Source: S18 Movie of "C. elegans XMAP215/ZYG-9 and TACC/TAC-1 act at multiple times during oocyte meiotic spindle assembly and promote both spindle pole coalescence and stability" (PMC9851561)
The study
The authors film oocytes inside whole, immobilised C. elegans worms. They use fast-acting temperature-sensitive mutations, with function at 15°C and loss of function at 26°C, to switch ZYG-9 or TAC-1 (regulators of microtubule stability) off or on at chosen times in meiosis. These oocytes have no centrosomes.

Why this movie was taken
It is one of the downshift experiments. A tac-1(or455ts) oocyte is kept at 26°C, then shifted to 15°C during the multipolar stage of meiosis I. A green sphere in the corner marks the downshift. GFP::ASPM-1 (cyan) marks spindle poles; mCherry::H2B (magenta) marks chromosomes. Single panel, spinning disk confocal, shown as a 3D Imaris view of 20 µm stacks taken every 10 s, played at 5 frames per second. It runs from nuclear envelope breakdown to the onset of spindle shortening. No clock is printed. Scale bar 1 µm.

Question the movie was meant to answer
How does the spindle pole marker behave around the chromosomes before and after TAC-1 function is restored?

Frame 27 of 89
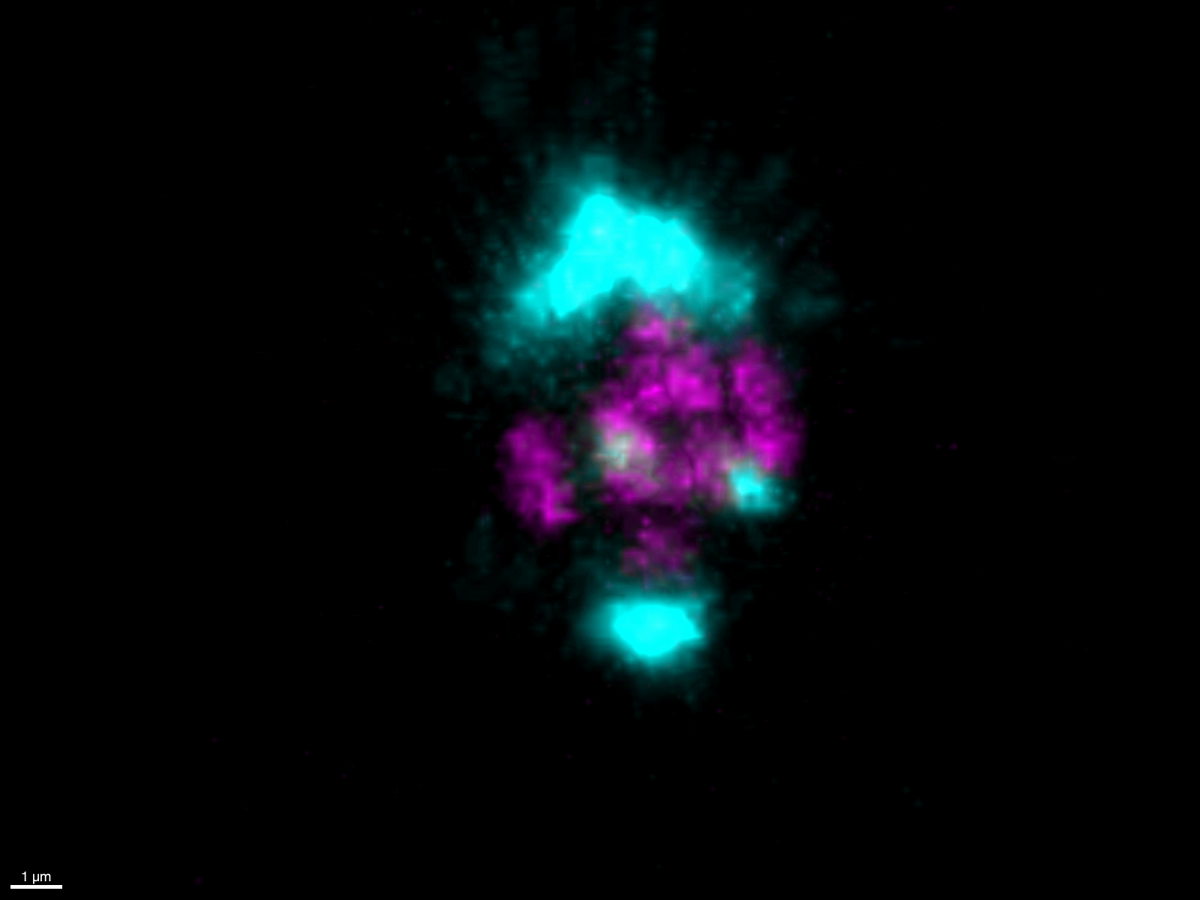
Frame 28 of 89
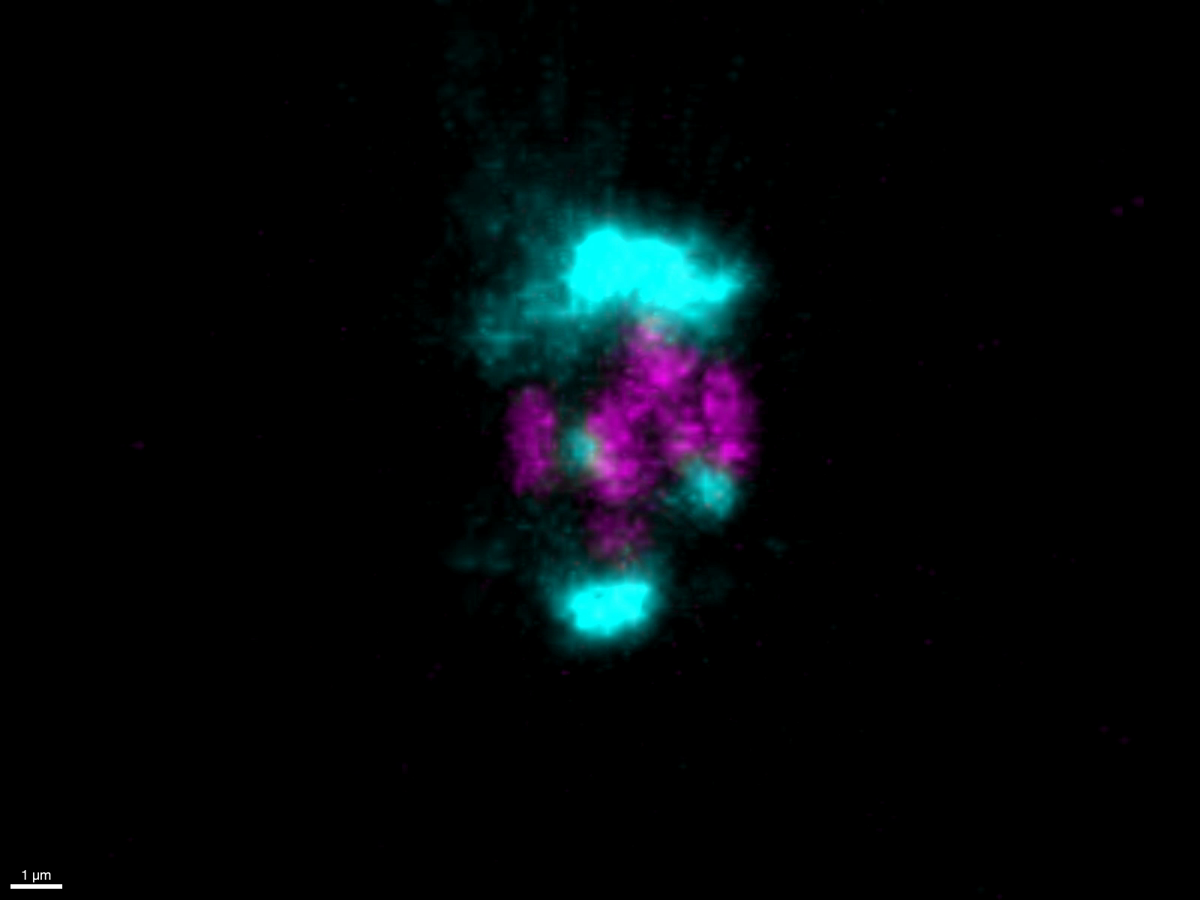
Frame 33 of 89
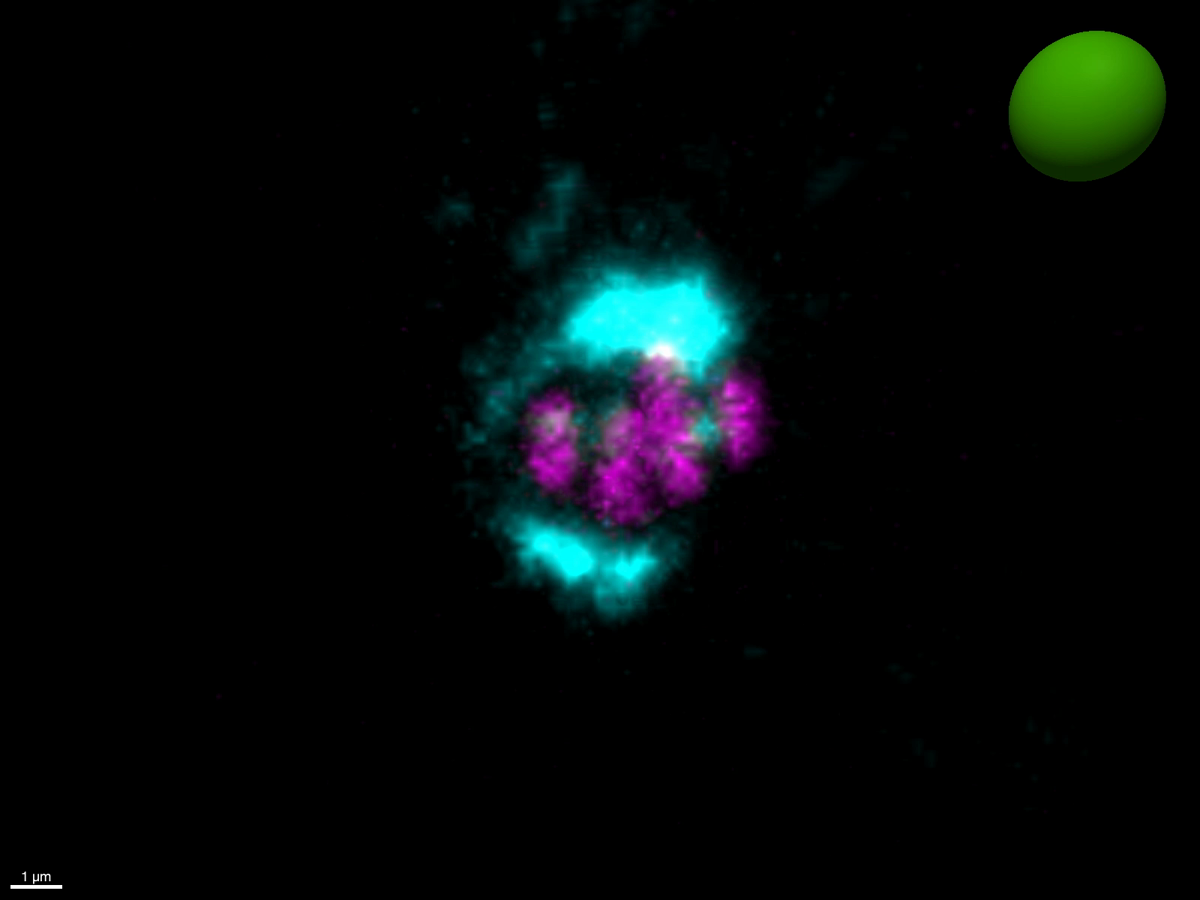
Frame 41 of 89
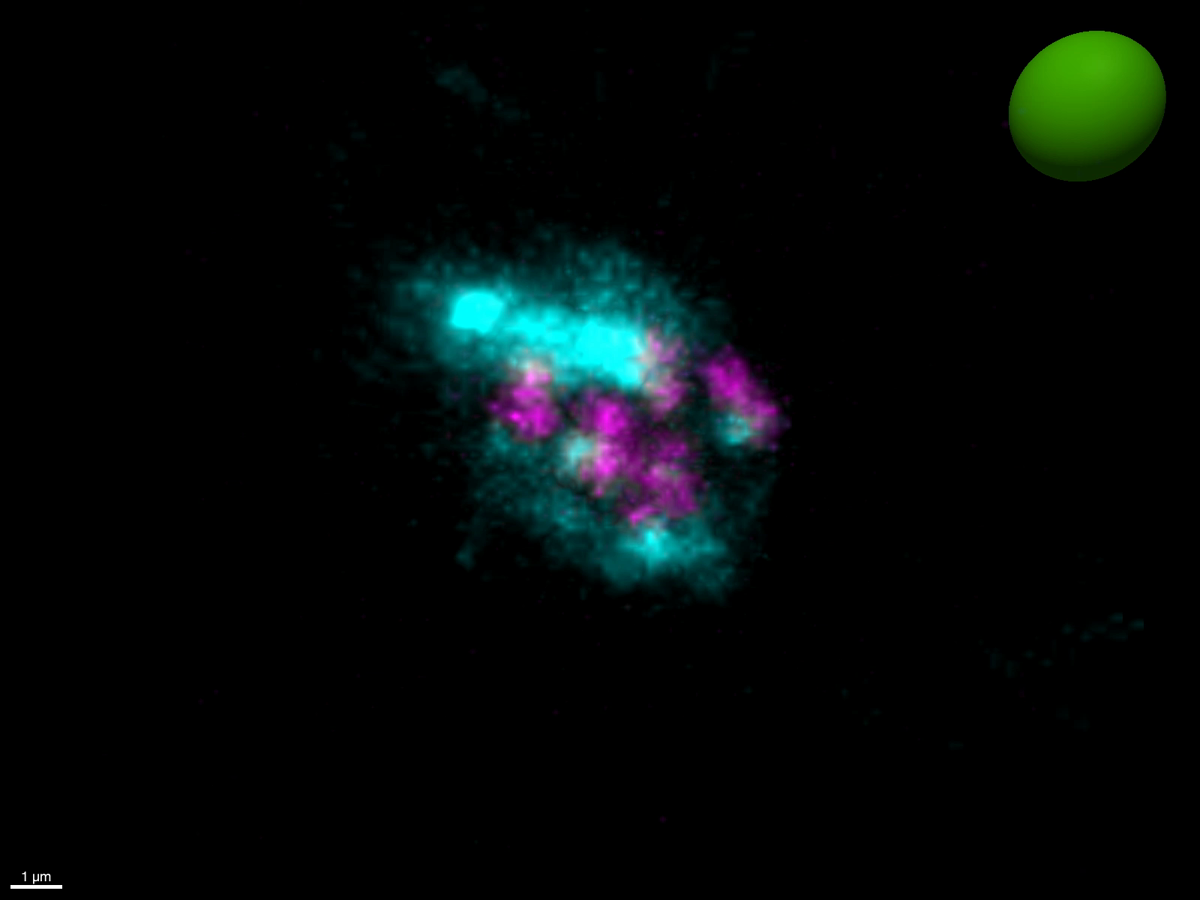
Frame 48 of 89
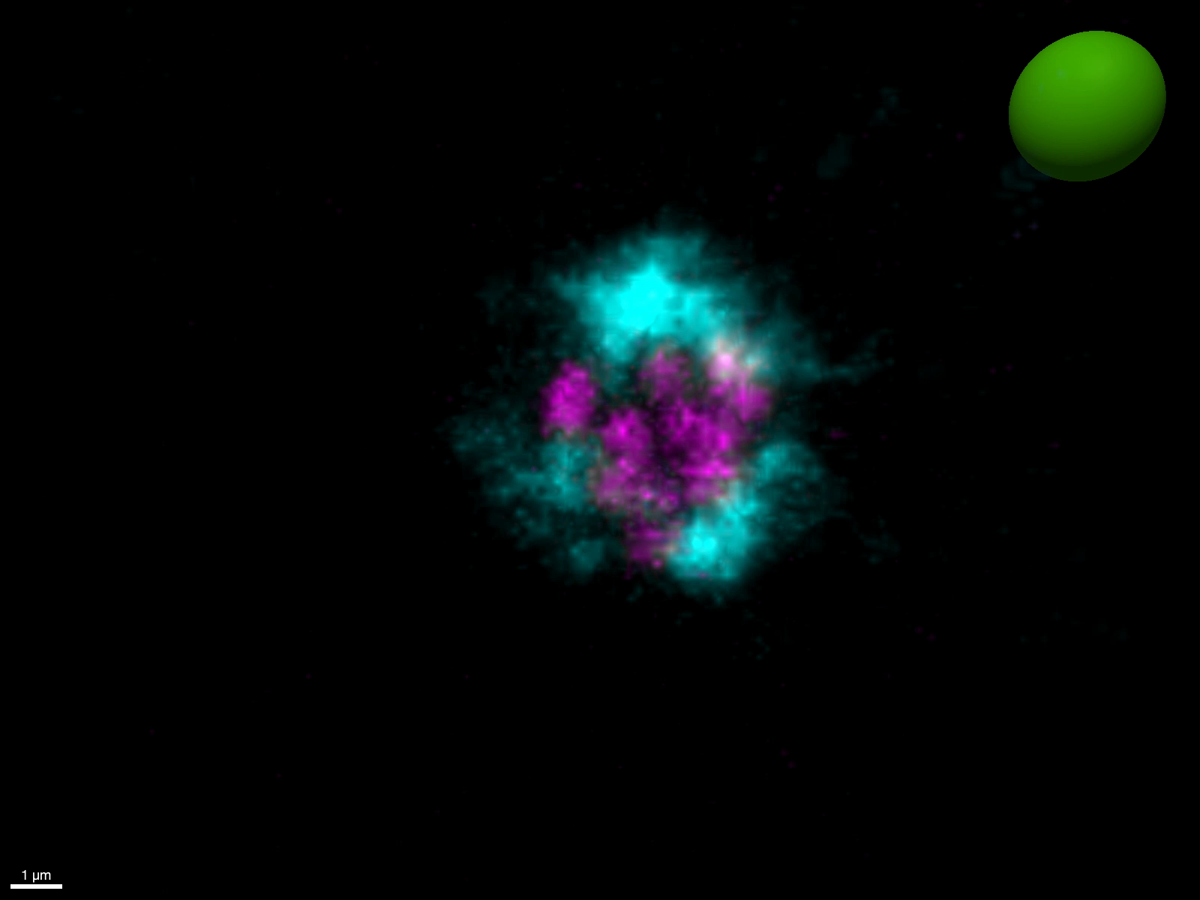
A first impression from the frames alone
After the downshift ASPM-1 returns to a shell around the chromosomes before two poles re-form. Seen: the tight pole present through frame 28 widens by 31-33, becomes a diffuse arc by 36-41, and ASPM-1 surrounds most of the chromosome group in 36-46. A brighter focus re-forms on that side by 48. Inference: the rescue may work by partial disassembly into a cage-like state followed by a second round of coalescence, not by direct tightening of the faulty poles. Restored TAC-1/ZYG-9 could change microtubule turnover and release mis-gathered minus ends. Cooling, slower motors at 15°C or an end-on turn are alternatives. The notes describe the loosening, but reversal to an earlier assembly stage would be a specific and testable mechanism.

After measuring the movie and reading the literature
Cooling loosens mutant spindle poles before they re-form
After cooling to restore TAC-1 in one mutant worm egg, a tight spindle pole spread into a loose arc for about two minutes and then partly gathered again along the same axis, a loosening the authors themselves already report.

The test that would settle the cause is missing: no control oocyte was cooled after forming tight poles, and no mutant ASPM-1 movie stays at 26C. What follows separates what is seen from that untested cause.

Worm oocytes build a spindle without centrosomes: ASPM-1 first lies along a microtubule cage, gathers into small foci, and these merge into two poles (PMC7328010). The first reader proposed that restoring TAC-1 sends a faulty spindle back to a shell-like stage.

The loosening is real in this oocyte. The lower pole is one tight spot through frame 30; the downshift mark appears at 31. It splits by 33, becomes an arc by 34-39, and a brighter focus returns by 47-50. Its bright area falls about three- to tenfold, while light in that zone falls by at most about 30%. Coverage around the chromosomes rises from 0.53 to 0.79, then drops to 0.57. Histone signal is steady over the event. Some tilt is possible.

It is less than a reset. The opposite pole stays bright, the axis stays at 80-120 degrees in 14 of 14 sampled frames, and the shell does not match this oocyte's early cage. The bright fraction never recovers (0.60 before, 0.33 at the end) and the lower focus dims again by 57-63, partly perhaps from depth or bleaching.

Loosening occurs in 2 of 2 mutant ASPM-1 downshift movies, one tac-1 and one zyg-9. S17 is the clearer: bright fraction 0.57, 0.11, then 0.62. In 2 of 2 warmed mutants, S14 and S15, foci split but brighten, although coverage there can reach 0.59, so coverage alone proves little. The one control downshift had no tight pole, so cooling remains a live rival.

The source paper already says this. Its Results state that prominent foci "reverted to a more diffuse network of smaller GFP::ASPM-1 foci" and then coalesced, citing this movie; Fig 4L shows this oocyte.

One loose end remains. The Discussion says pole-growth changes were seen only in zyg-9, yet by eye the tac-1 averages in S8C dip from about 2.1-2.3 to 1.45 cubic micrometres and return to 2.3, and a straight line would hide this. S8D shows no clear dip and the error bars are wide, so it is a lead only. That loosening is needed for rescue, or works by releasing minus ends, is untested.

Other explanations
1. Cooling itself loosens any tight pole: about 20% as main cause, not excluded. For: the only control opened (S16) had no tight poles at its shift (frame 16). Against: S16 foci grow after the shift, bright fraction 0.10 to 0.28, with dips and a drop to near zero at the very end; control averages in Fig 4O,P and S8C,D do not fall; 15C oocytes do form two poles (S6).

2. Tilt or end-on lower pole: under 10% as whole cause, about 35% as contributor. For: shorter projected pole distance, more ASPM-1 over H2B. Against: tilt should not dim and widen a compact spot, and S17 shows it with several poles at different angles.

3. Focus, bleaching, display scaling: under 5% for frames 33-46 (H2B steady, upper pole saturated), but may explain the late dimming after about frame 53.

4. Ordinary mutant instability with chance timing: about 10%. For: Table 2 counts 7 splits in 5 of 6 tac-1 downshift oocytes, 3 of the 7 within 90 s after the shift and the other 4 before it. Against: foci in S14 and S15 split but stay compact.

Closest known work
PMC9851561 (source, opened): nearest. Same oocyte, same reversion and re-coalescence. Left over: axis retention and the unrecovered upper/lower asymmetry in one oocyte, and the possible two-phase course in S8C.
PMC9757581 (opened at passages): removing ZYG-9 from formed spindles splits ASPM-1 poles; FRAP of ASPM-1 and ZYG-9. Loss direction only in what was read.
PMC7328010 (opened at passages): ASPM-1 on the cage, then foci, then two poles; forward assembly.
PMC8963883 (abstract only): dynein removal splays oocyte poles.
No other restoration study appeared in six literature searches.

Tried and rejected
Gini on rendered frames: flat in S18 because of clipping. Angular coverage and order as sole tests: not specific, since S14 and S15 also reach similar values. S9 tubulin: cannot score poles. S16 as a cooling control: no tight pole. Return to the original cage: rejected on coverage and radius. First shape script gave no output, rerun at lower resolution.

